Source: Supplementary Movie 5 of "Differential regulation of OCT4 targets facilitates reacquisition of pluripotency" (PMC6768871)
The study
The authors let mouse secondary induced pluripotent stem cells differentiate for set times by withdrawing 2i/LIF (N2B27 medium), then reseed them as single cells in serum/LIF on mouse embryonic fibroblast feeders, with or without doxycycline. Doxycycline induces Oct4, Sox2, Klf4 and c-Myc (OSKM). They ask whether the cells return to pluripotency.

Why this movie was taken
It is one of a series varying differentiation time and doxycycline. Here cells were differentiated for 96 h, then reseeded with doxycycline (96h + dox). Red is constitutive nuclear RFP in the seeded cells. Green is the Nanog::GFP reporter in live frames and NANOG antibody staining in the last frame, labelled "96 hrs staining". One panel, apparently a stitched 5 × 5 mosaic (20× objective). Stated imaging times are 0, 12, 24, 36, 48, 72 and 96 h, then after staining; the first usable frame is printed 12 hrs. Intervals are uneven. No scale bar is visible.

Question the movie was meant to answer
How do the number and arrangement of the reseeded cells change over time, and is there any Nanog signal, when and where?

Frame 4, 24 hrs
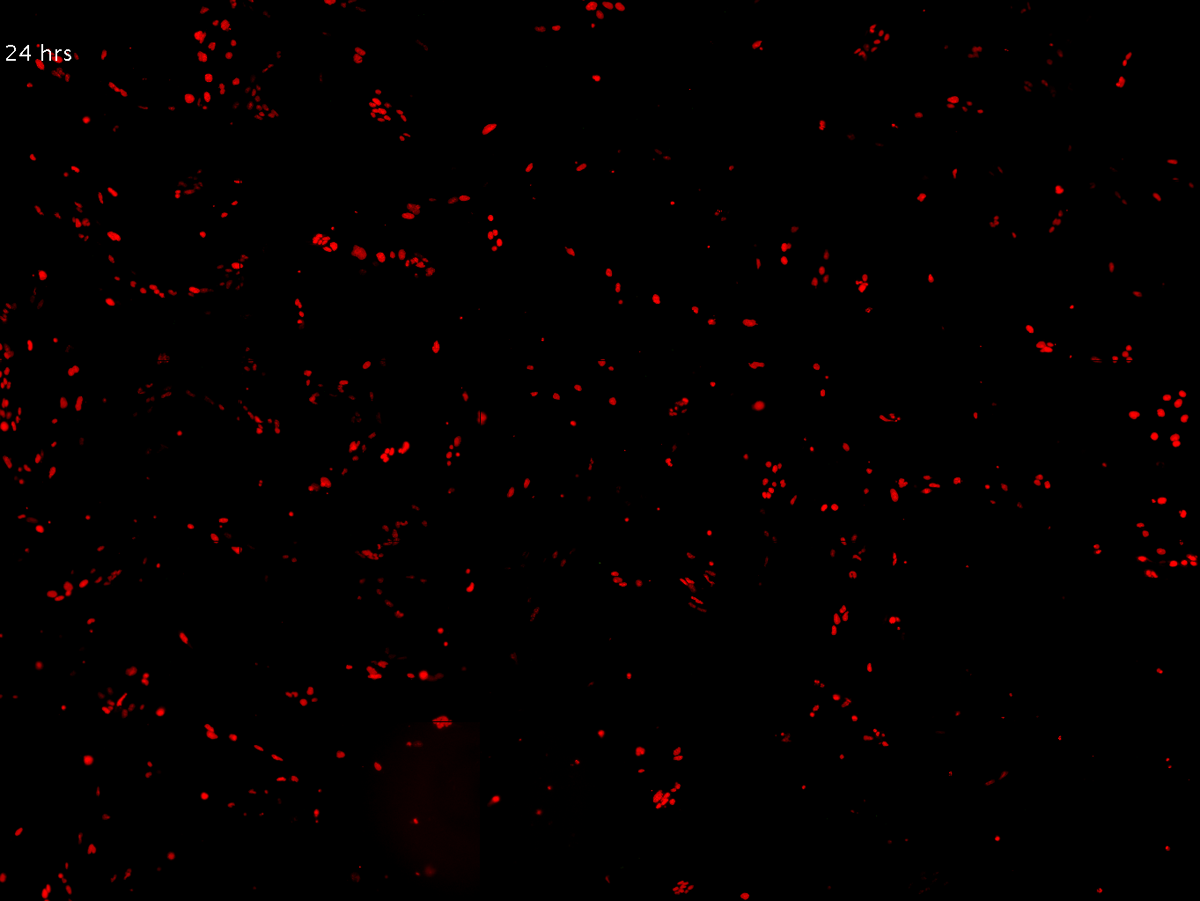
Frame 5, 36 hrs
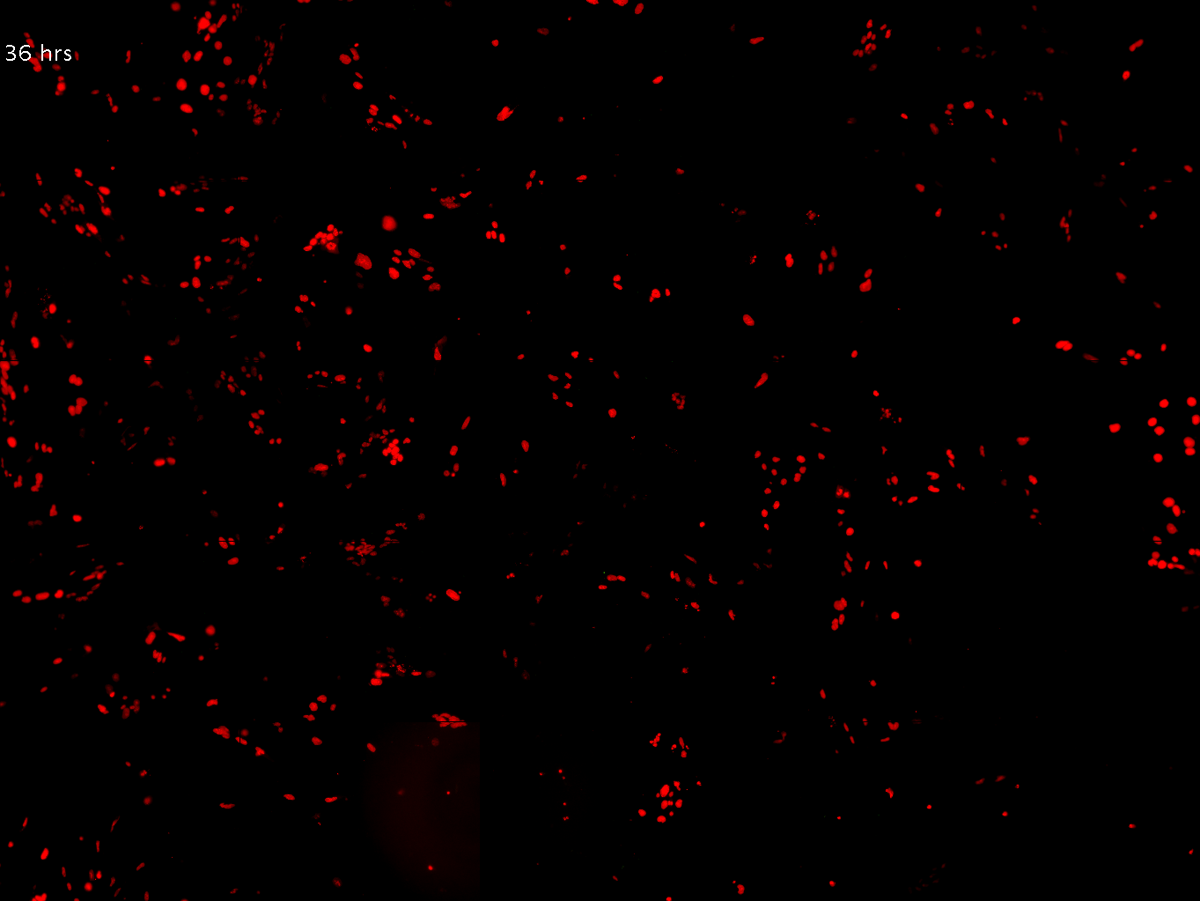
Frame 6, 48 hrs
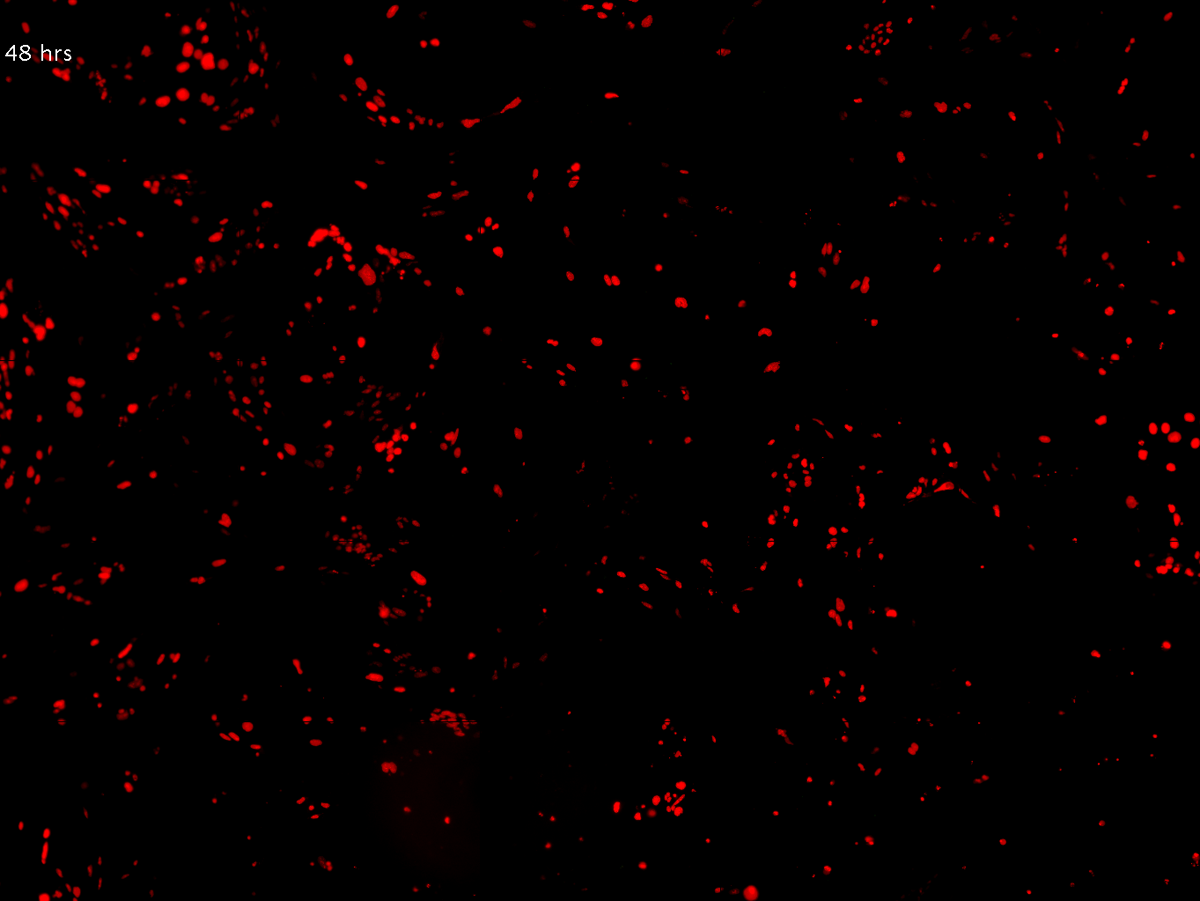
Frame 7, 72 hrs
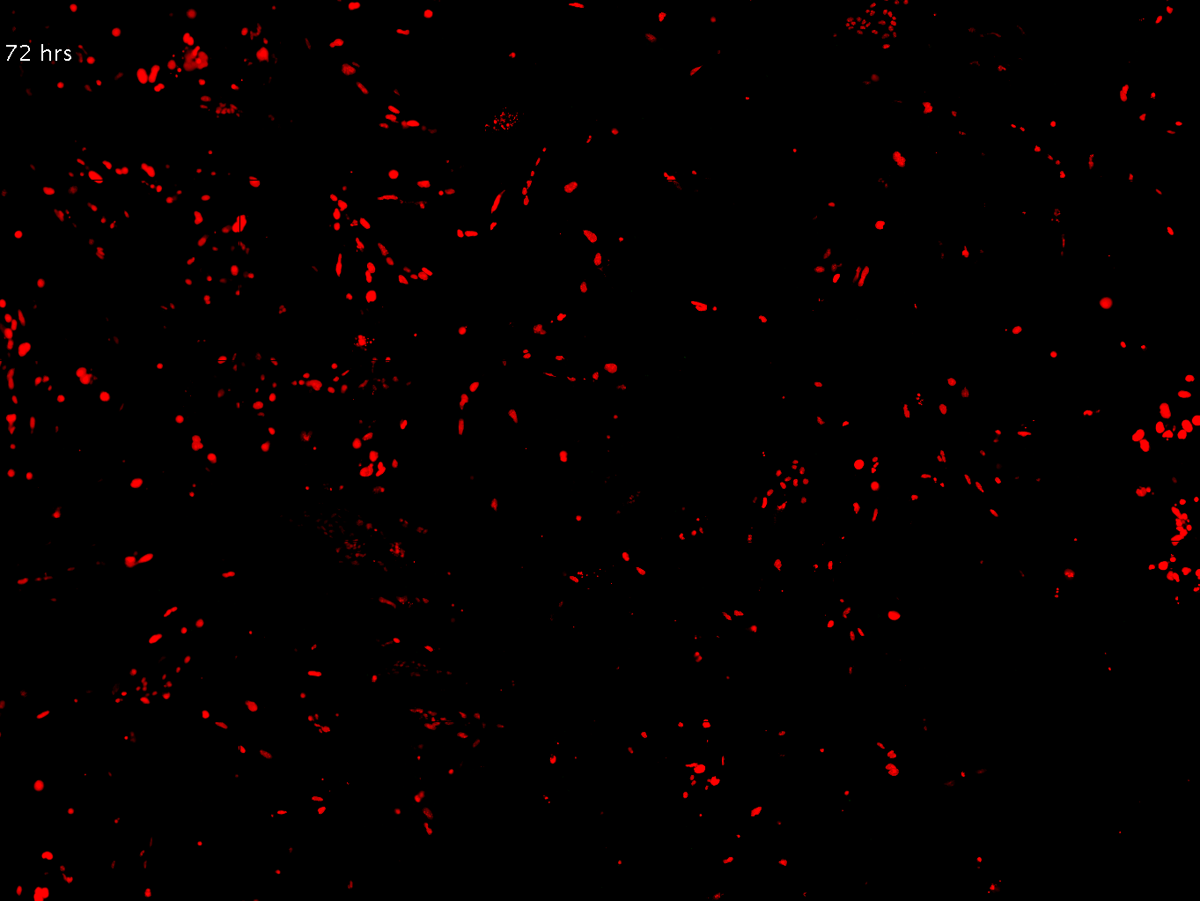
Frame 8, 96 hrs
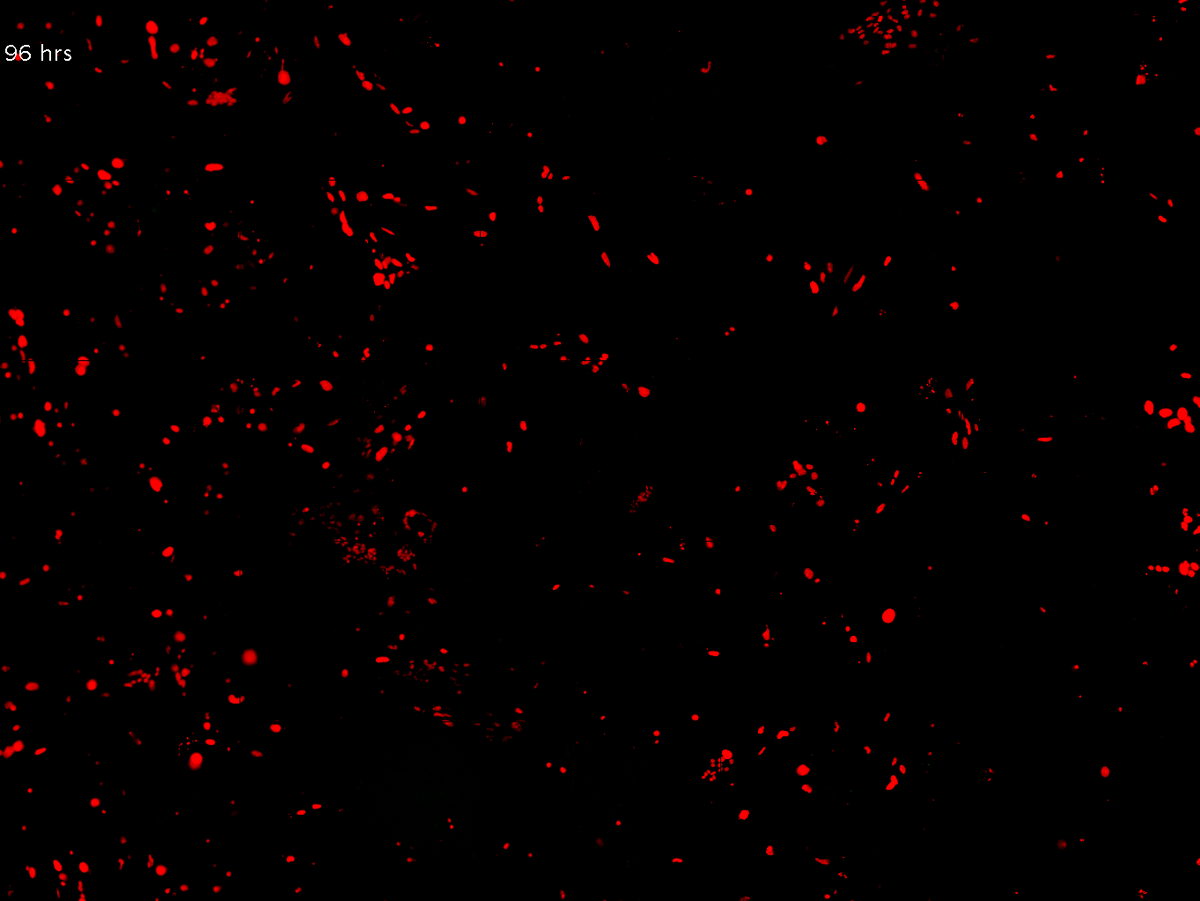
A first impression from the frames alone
A compact colony expands under doxycycline and survives fixation without detectable Nanog. Seen: a loose group becomes a rounded patch of small, close-set nuclei. It grows from about ten at 24 h to nearly twenty at 48 h, about twenty-seven at 72 h and the high thirties at 96 h. It persists after fixation with no Nanog::GFP or NANOG staining at this display threshold. Established: Nanog is part of the naive network and normally marks its restoration. Inference: colony-type growth and cohesion are separated from Nanog reactivation here. The cells could be stalled partial reprogramming intermediates, proliferating committed epithelial-like cells, or cells with weak NANOG. Growth looks slower after 48 h, but the colony meets the field edge, so the later counts are lower limits.

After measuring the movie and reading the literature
Loose Nanog-negative patch grows but fails to reprogram
One small group of cells given the four reprogramming factors grows into a patch of about 35 nuclei over four days without bright signal for the pluripotency marker Nanog, which matches the failed-reprogramming outcome that the source paper already describes and illustrates.

The study asks whether cells that have left pluripotency can be pulled back by OSKM. Nothing here tests the identity of the flagged cells: there is no lineage stain, dox withdrawal or continuous tracking. What follows concerns one patch in one movie.

The patch grows. It holds five or six nuclei at 12 h, 9 at 24 h, 17 at 48 h, 24 at 72 h and 34 at 96 h; a coarser detector gives lower, less smooth numbers but also rises overall. Fitted doubling is about 21 h to 48 h and about 46 h afterwards, but the field edge cuts the patch, so the slowing is not secure. The gain on staining accompanies a frame shift. Patch nuclei carry no green above surroundings. Bright signal is visible in other movies, but green is clipped here, so weak NANOG is untested.

'Compact' is wrong for the end point by outline: hull area per nucleus doubles between 48 and 96 h, although nearest-neighbour spacing is unchanged. The paper describes failed lineages as loosely defined NANOG-negative patches, unlike compact NANOG-positive colonies. Its Fig. 2c bottom row shows one, tight at 48 h and loose at 96 h, and Fig. 2d assigns all 96 h lineages to this class. Supplementary Fig. 1k marks the 96 h colonies as below the size threshold. The finding is in the source.

A stalled intermediate is not excluded. Against needing one, cells differentiated 48 h and given no dox also form Nanog-negative patches (at least 2 of 16 large objects), though some look faintly orange after staining. Growth without naive markers is known in pre-iPS clones, and OSKM colonies precede Nanog in MEFs. A single-cell origin is not shown: weak registration puts two or three nuclei at the site at 0 h.

For an OSKM effect, GFP-negative nuclei are more clustered in the 96 h +dox field than the -dox field: 18-19% versus 0% have at least seven close neighbours, or 5.5% versus 0% with a strict detector. Against it, this is one field each, processing differs, and by 12 h the +dox field is already more clustered in two of three settings. The -dox field also holds one bright green colony, although Fig. 2d scores that condition wholly negative; the reason is unknown.

Verdict: growth confirmed for one patch; final compactness not; Nanog absence confirmed only for bright signal. The outcome is ordinary and already reported.

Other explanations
1. Stalled partial-reprogramming intermediate driven by OSKM: about 15%. For: in 1 +dox field versus 1 -dox field, GFP-negative nuclei with at least 7 neighbours within 25 px at 96 h are 0.18-0.19 versus 0.00 (tile bootstrap 0.10-0.28), 0.055 versus 0.00 with a strict detector (interval from 0.009); density-matched 4-neighbour fraction 0.13-0.15 versus about 0.02. Against: n = 1 field each; at 12 h Movie 5 is already more clustered in two of three settings (0.08-0.09 versus 0.04-0.05) though not in the third (0.078 versus 0.091); Movie 6 is not cluster-free early (0.007-0.008 at 0 h; above its null to 48 h); image processing differs.
2. Weak NANOG hidden by display clipping: about 10%, not exclusive. For: green floor is zero. Against: the paper scores all 96 h lineages GFP-,ab-. But its static assay gives a nonzero, widely spread Nanog+ fraction at 96 h + dox (Fig. 1d) and 0.6% NANOG+ colony yield.
3. Recruitment or merging of neighbours as the main source: about 10%, not exclusive of the cell identities above. Against: sparse surroundings. For: uneven intervals prevent tracking; possible multi-cell start; authors admit merging.
4. Artefact: under 5%. The patch changes shape in every live frame and is found by two detectors.

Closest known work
PMC6768871 (source, passages opened): nearest; same cells, assay and outcome class, illustrated and scored. Left as new: only nuclear counts of one patch. PMC3025321 (opened): pre-iPS clones proliferate in serum/LIF without hallmarks of naive pluripotency; differs in being retroviral clones read by Oct4-GFP. PMC6449870 (opened): day-6 OSKM colonies express CDH1 and SALL4, with Nanog and Esrrb appearing later; differs in MEF start and markers. PMC8349648 (opened): continuous OSKM sustains ESC pluripotency; a different question. PMC6213284 (not opened, search listing): commitment on Esrrb loss; background.

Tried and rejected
Phase correlation for drift: errors 0.9-0.98 between live frames, unreliable. 0-12 h brute-force shift: best r only 0.29, a weak guide. First segmentation merged nuclei; replaced by upsampled blob detection. Green fraction of large objects across movies: merged blobs, the time label probably counted as an object, unequal backgrounds; rough only. Clustering against a jittered null over-splits nuclei; repeated at three coarser settings with density matching. The fixed clustering script's GFP+ flag in Movie 5's last frame (33 nuclei) is read as label text, not retested. Searches found nothing closer than the source.

